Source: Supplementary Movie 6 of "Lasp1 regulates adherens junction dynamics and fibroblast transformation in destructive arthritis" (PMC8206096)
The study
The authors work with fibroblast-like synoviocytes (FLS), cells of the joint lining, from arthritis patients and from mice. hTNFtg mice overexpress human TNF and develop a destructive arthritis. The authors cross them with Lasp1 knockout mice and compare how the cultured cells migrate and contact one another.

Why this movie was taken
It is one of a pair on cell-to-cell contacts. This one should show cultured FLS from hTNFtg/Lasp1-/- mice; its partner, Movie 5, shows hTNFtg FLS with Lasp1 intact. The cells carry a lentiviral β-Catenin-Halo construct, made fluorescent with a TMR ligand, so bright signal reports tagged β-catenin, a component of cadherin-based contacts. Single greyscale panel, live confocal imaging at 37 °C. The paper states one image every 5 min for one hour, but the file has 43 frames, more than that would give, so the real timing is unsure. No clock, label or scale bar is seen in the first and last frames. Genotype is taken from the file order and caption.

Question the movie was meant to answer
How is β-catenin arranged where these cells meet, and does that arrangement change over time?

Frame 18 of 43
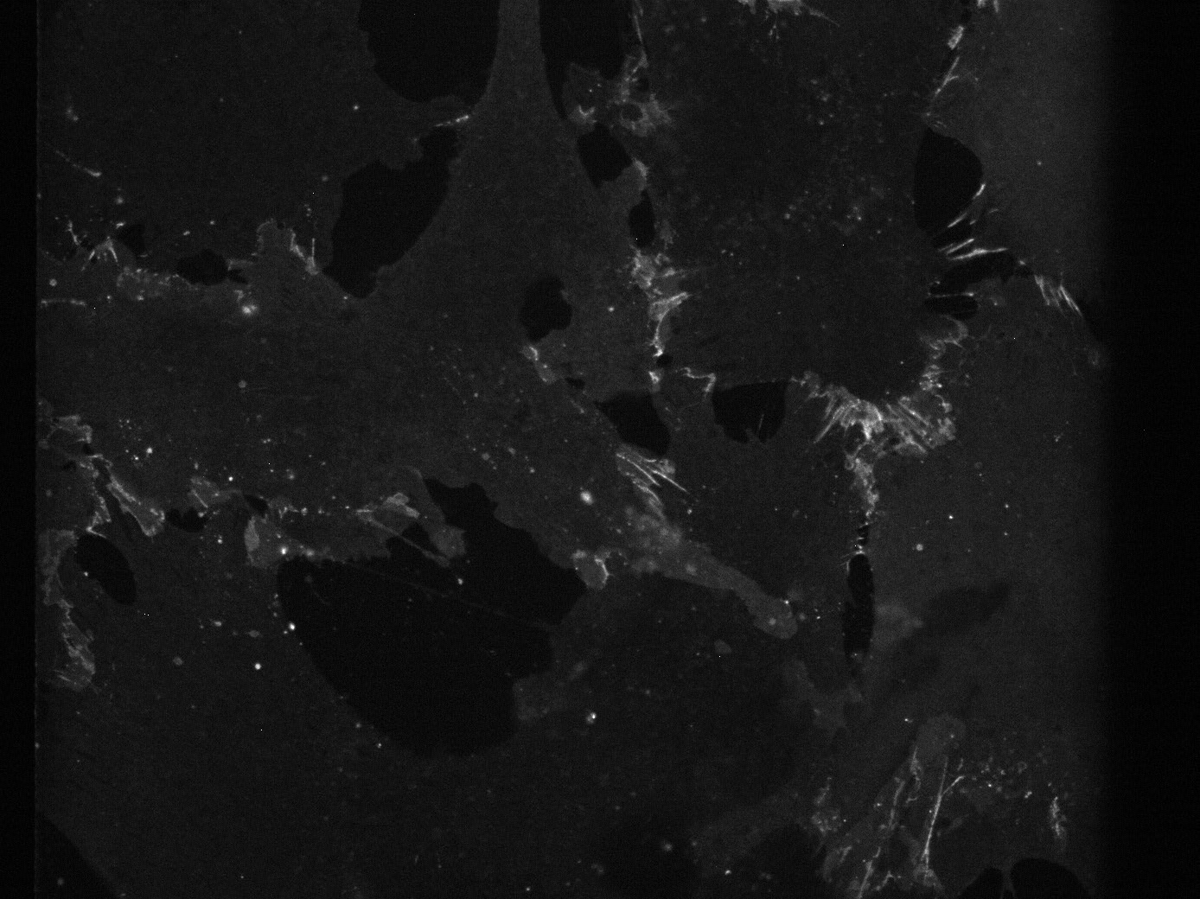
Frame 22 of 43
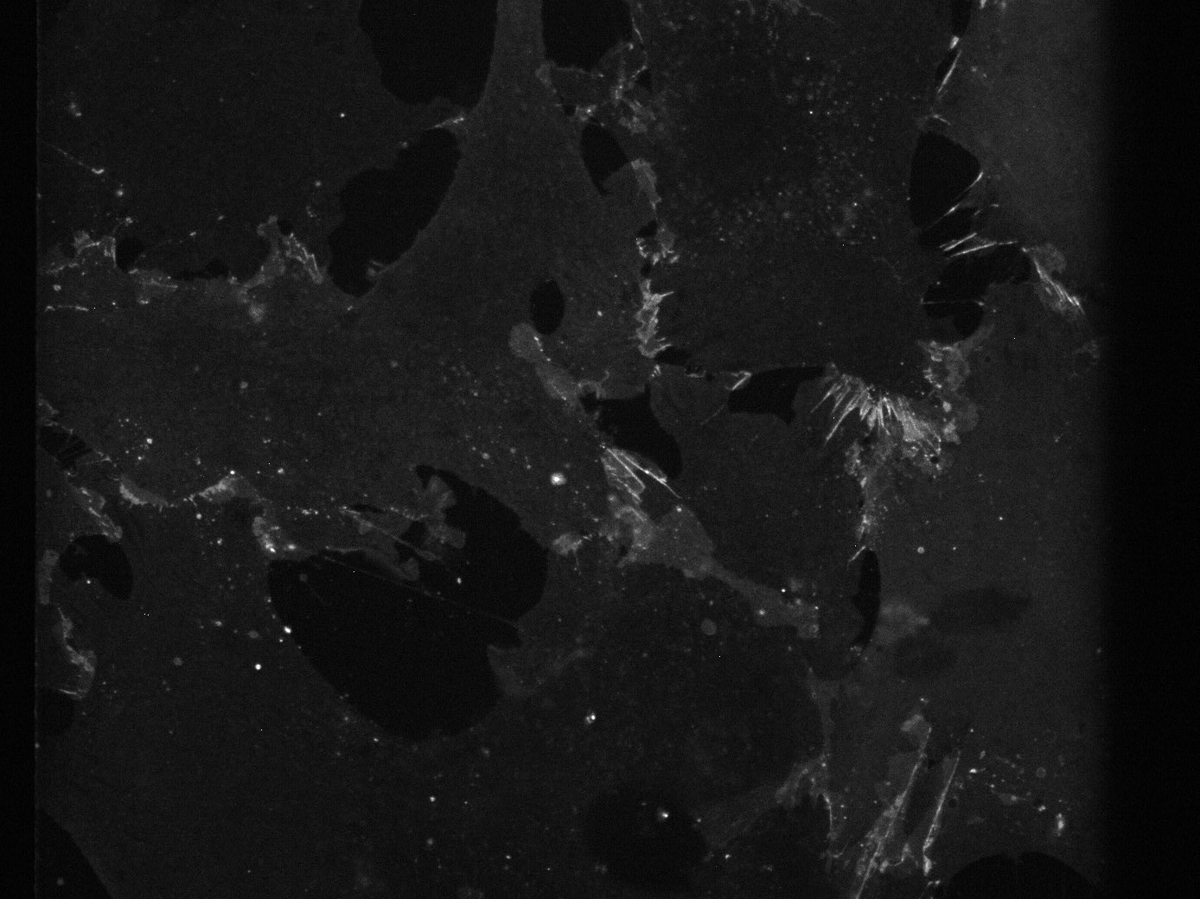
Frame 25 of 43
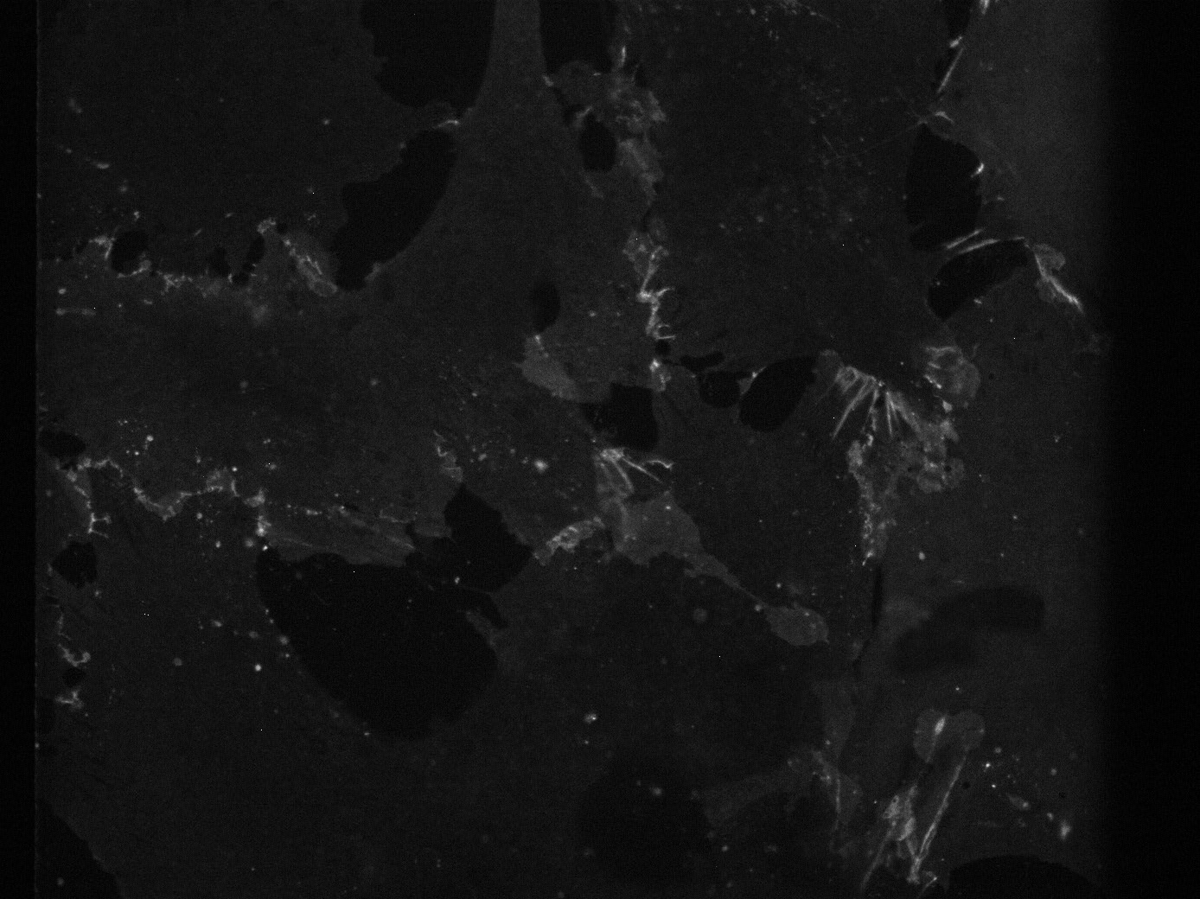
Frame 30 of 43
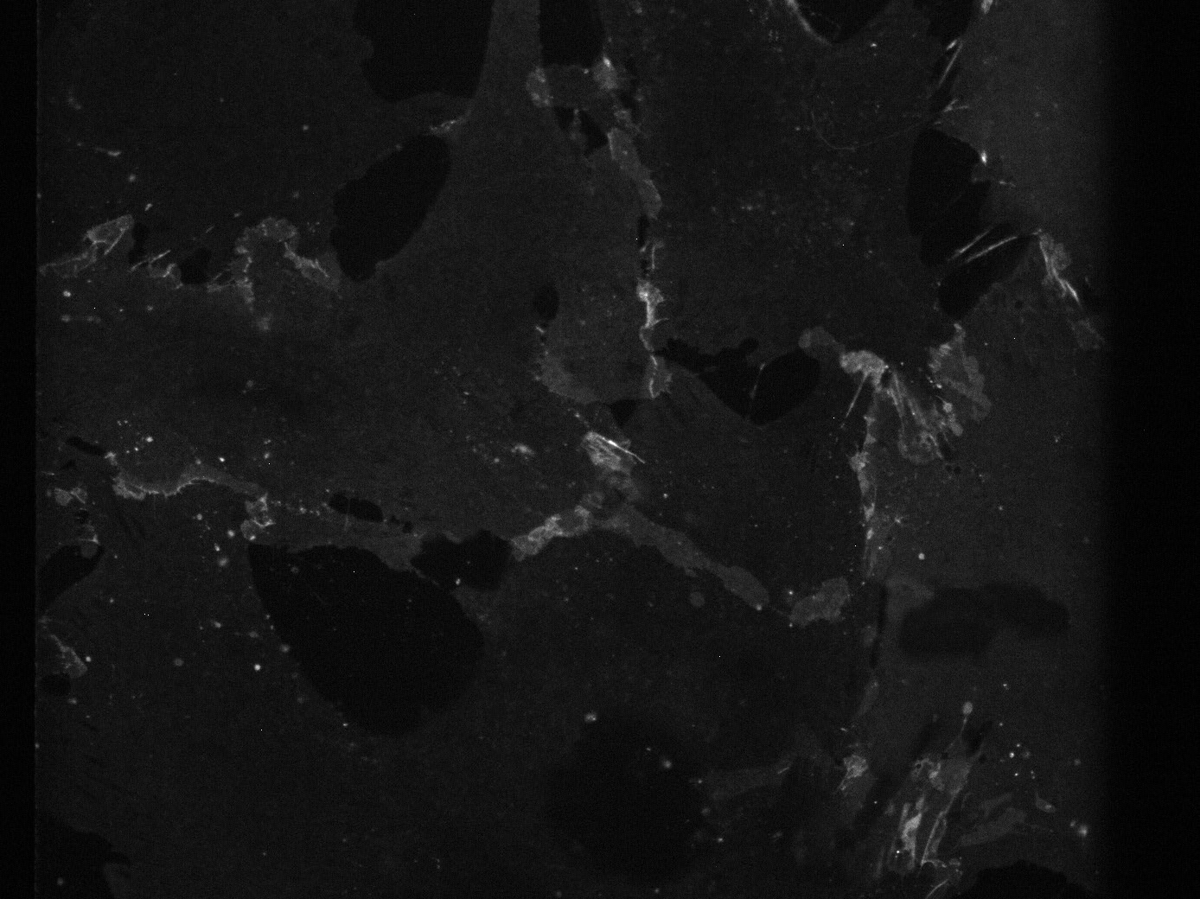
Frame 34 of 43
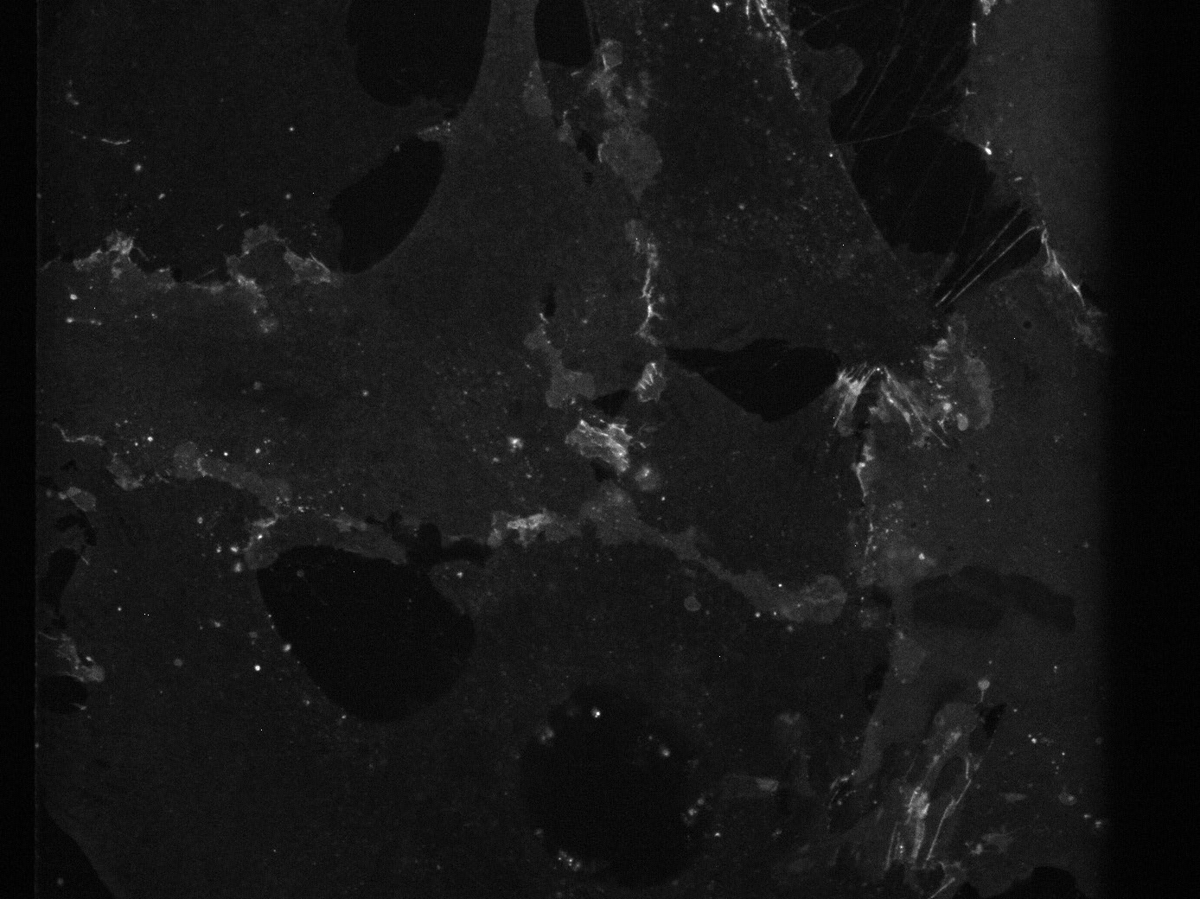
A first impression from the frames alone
A soft-rimmed round dark patch grows inside a cell while the open gap at that cell's edge shrinks. Seen: the patch is small by frames 17-18 and grows steadily to become the largest dark area by frame 43. Its rim stays diffuse, in contrast with the sharp bare openings. Puncta lie on the rim and one sits near the centre. Over the same frames the large opening closes. A darker area also appears near this place at the lower edge of the field in the earliest frames and is not evident around frame 13, so it may recur. Inference: this could be a fluid-filled dome or lifted underside, a huge vacuole, or a transcellular hole. A soft rim and puncta over the dark area favour lifted material above the focal plane, but do not prove it. Its growth as the gap closes may reflect a cell pulled outward with limited area.

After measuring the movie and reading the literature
A round dark patch expands inside one cell
In one joint-lining cell, a round area without in-focus cell signal grows about sevenfold while fully in view; it may be a hole through the cell or a part lifted off the glass, which this movie cannot separate, and similar holes are known in other fibroblasts.

What this dark patch is cannot be settled here: no z-stack, membrane or fluid dye exists for it, and no further test can be run. What is seen is one patch in one cell of one movie.

A cell spread on glass appears as faint even haze in this beta-catenin movie, and apparent bare glass appears black. In the lower cell a round black area grows from about 5,700 to 39,900 pixels over frames 21-43, roughly 45-50 um across by the Fig. 4d bar. Bleaching, repeated frames and focus drift do not account for it.

Two parts of the first description change. The patch does not vanish and recur: it dwindles at the lower field edge, is still 2,700 pixels at frame 13, and regrows from frame 17. Its growth is not shown to depend on closure of the opening. Early on both areas fall together, and their frame-to-frame changes are only weakly related.

Labelled cytoplasm has left the focal plane. The floor is as dark as the opening (10.9 against 10.9 at frame 30; cytoplasm about 19), and one speck keeps its place while the rim passes over it. Both facts fit a hole and also fit a lifted underside. A nucleus does not fit.

The evidence splits. For lifting: the rim is broad, and grey falls steadily inward in frame 43 while the opening is nearly flat. Against lifting: no roof haze is found, but bare level varies by 1-1.5 grey across the field, so a faint roof would be missed. A soft rim alone decides little, because the opening's right edge is also soft, sharpens at frame 22 and softens again later.

In Movie 4, same stated genotype with labelled actin, two round holes widen in actin-poor zones to over 7,000 pixels each, and bright protrusions then appear at their rims. They are sharp-rimmed, so they are a related event and not a repeat. None of three movies shows a growing soft-rimmed patch. Neither hTNFtg movie showed comparable widening in sampled frames, but one field each tests nothing about Lasp1, and Movie 3 has small slits.

The source paper does not mention it in passages read, and Fig. 4d crops it out. The nearest known result is macroapertures in mDia1/3-deficient fibroblasts; toxin-induced endothelial tunnels are similar. What is left as new is the setting.

Verdict: hole about 45%, lifted dome about 37%, unlabelled cell about 13%. Cause is untested.

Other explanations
1. Ventral lift or fluid-filled dome, intact cell above the focal plane: about 37%. FOR: broad rim, inward gradient and graded upper part, fixed punctum left near the glass. AGAINST: no roof haze found, core equal to or slightly darker than the opening; but a thin roof outside the section, or haze under about 1 grey, would be missed. Test needed: z-stack; not available.
2. Unlabelled or very dim cell or body under or within the labelled layer: about 13%. FOR: Movie 5 contains one very dim cell, so label varies. AGAINST: no nucleus or perinuclear granules in the patch, and it stays round while growing. Test needed: transmitted light or a second dye; not available.
3. Giant vacuole: about 4%. AGAINST: it would have to exclude cytoplasm down to bare level over about 45 um at this plane.
4. Nucleus or focus/illumination artefact: about 1%. AGAINST: Movie 5 nuclei are roughly 130 px across and intermediate grey; the patch reaches about 225 px at bare level; focus does not track growth.

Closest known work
NEAREST: PMC11524191 (opened): NIH 3T3 and CF-1 fibroblasts lacking mDia1/3 form tension- and contractility-induced macroapertures in low-actin regions between stress fibres, after fibre rupture, closing by constriction. Same: holes inside flat fibroblasts, in actin-poor zones (the 2 holes of Movie 4). Different: formin loss, no TNF or Lasp1, and lamellipodial invasion only after blebbistatin. Left as new: only the setting (synovial fibroblasts) and a soft-rimmed patch of about 45-50 um whose nature is unproven.
PMC5490010 (opened): endothelial tunnels, dewetting-like opening, actomyosin ring, lamellipodia-like closure; toxin-triggered.
PMC10959525 (opened): endothelial tunnels up to 10-20 um, more frequent in thinner, more spread cells.
PMC8185649 (opened): WAVE complex at closing transcellular holes.
PMC10656516 (abstract only): hydraulic pockets under adhered vesicles, an analogue of the dome rival.
No paper on such holes in synoviocytes or Lasp1-deficient cells was found in three relevant searches, which is not proof of absence.

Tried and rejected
Bleaching: cytoplasm level constant. Focus drift as cause: weak residual correlation (-0.34), small change on refocus. Disappearance and recurrence: rejected, the patch is continuous. Coupling to closure of the opening: not supported. Soft rim as proof of lifting: rejected, one edge of the opening is soft too. Roof haze: none found, but the sensitivity is limited to about 1 grey. Nucleus: patch too large and too dark. Rim width failed for the patch at frames 9 and 22 (no inner baseline) and is not used. The first Movie 4 hole fluctuated (259, 157, 366 px at frames 42, 48, 56) before widening, and the second shrank from 7,408 to 6,228 px over frames 78-80.

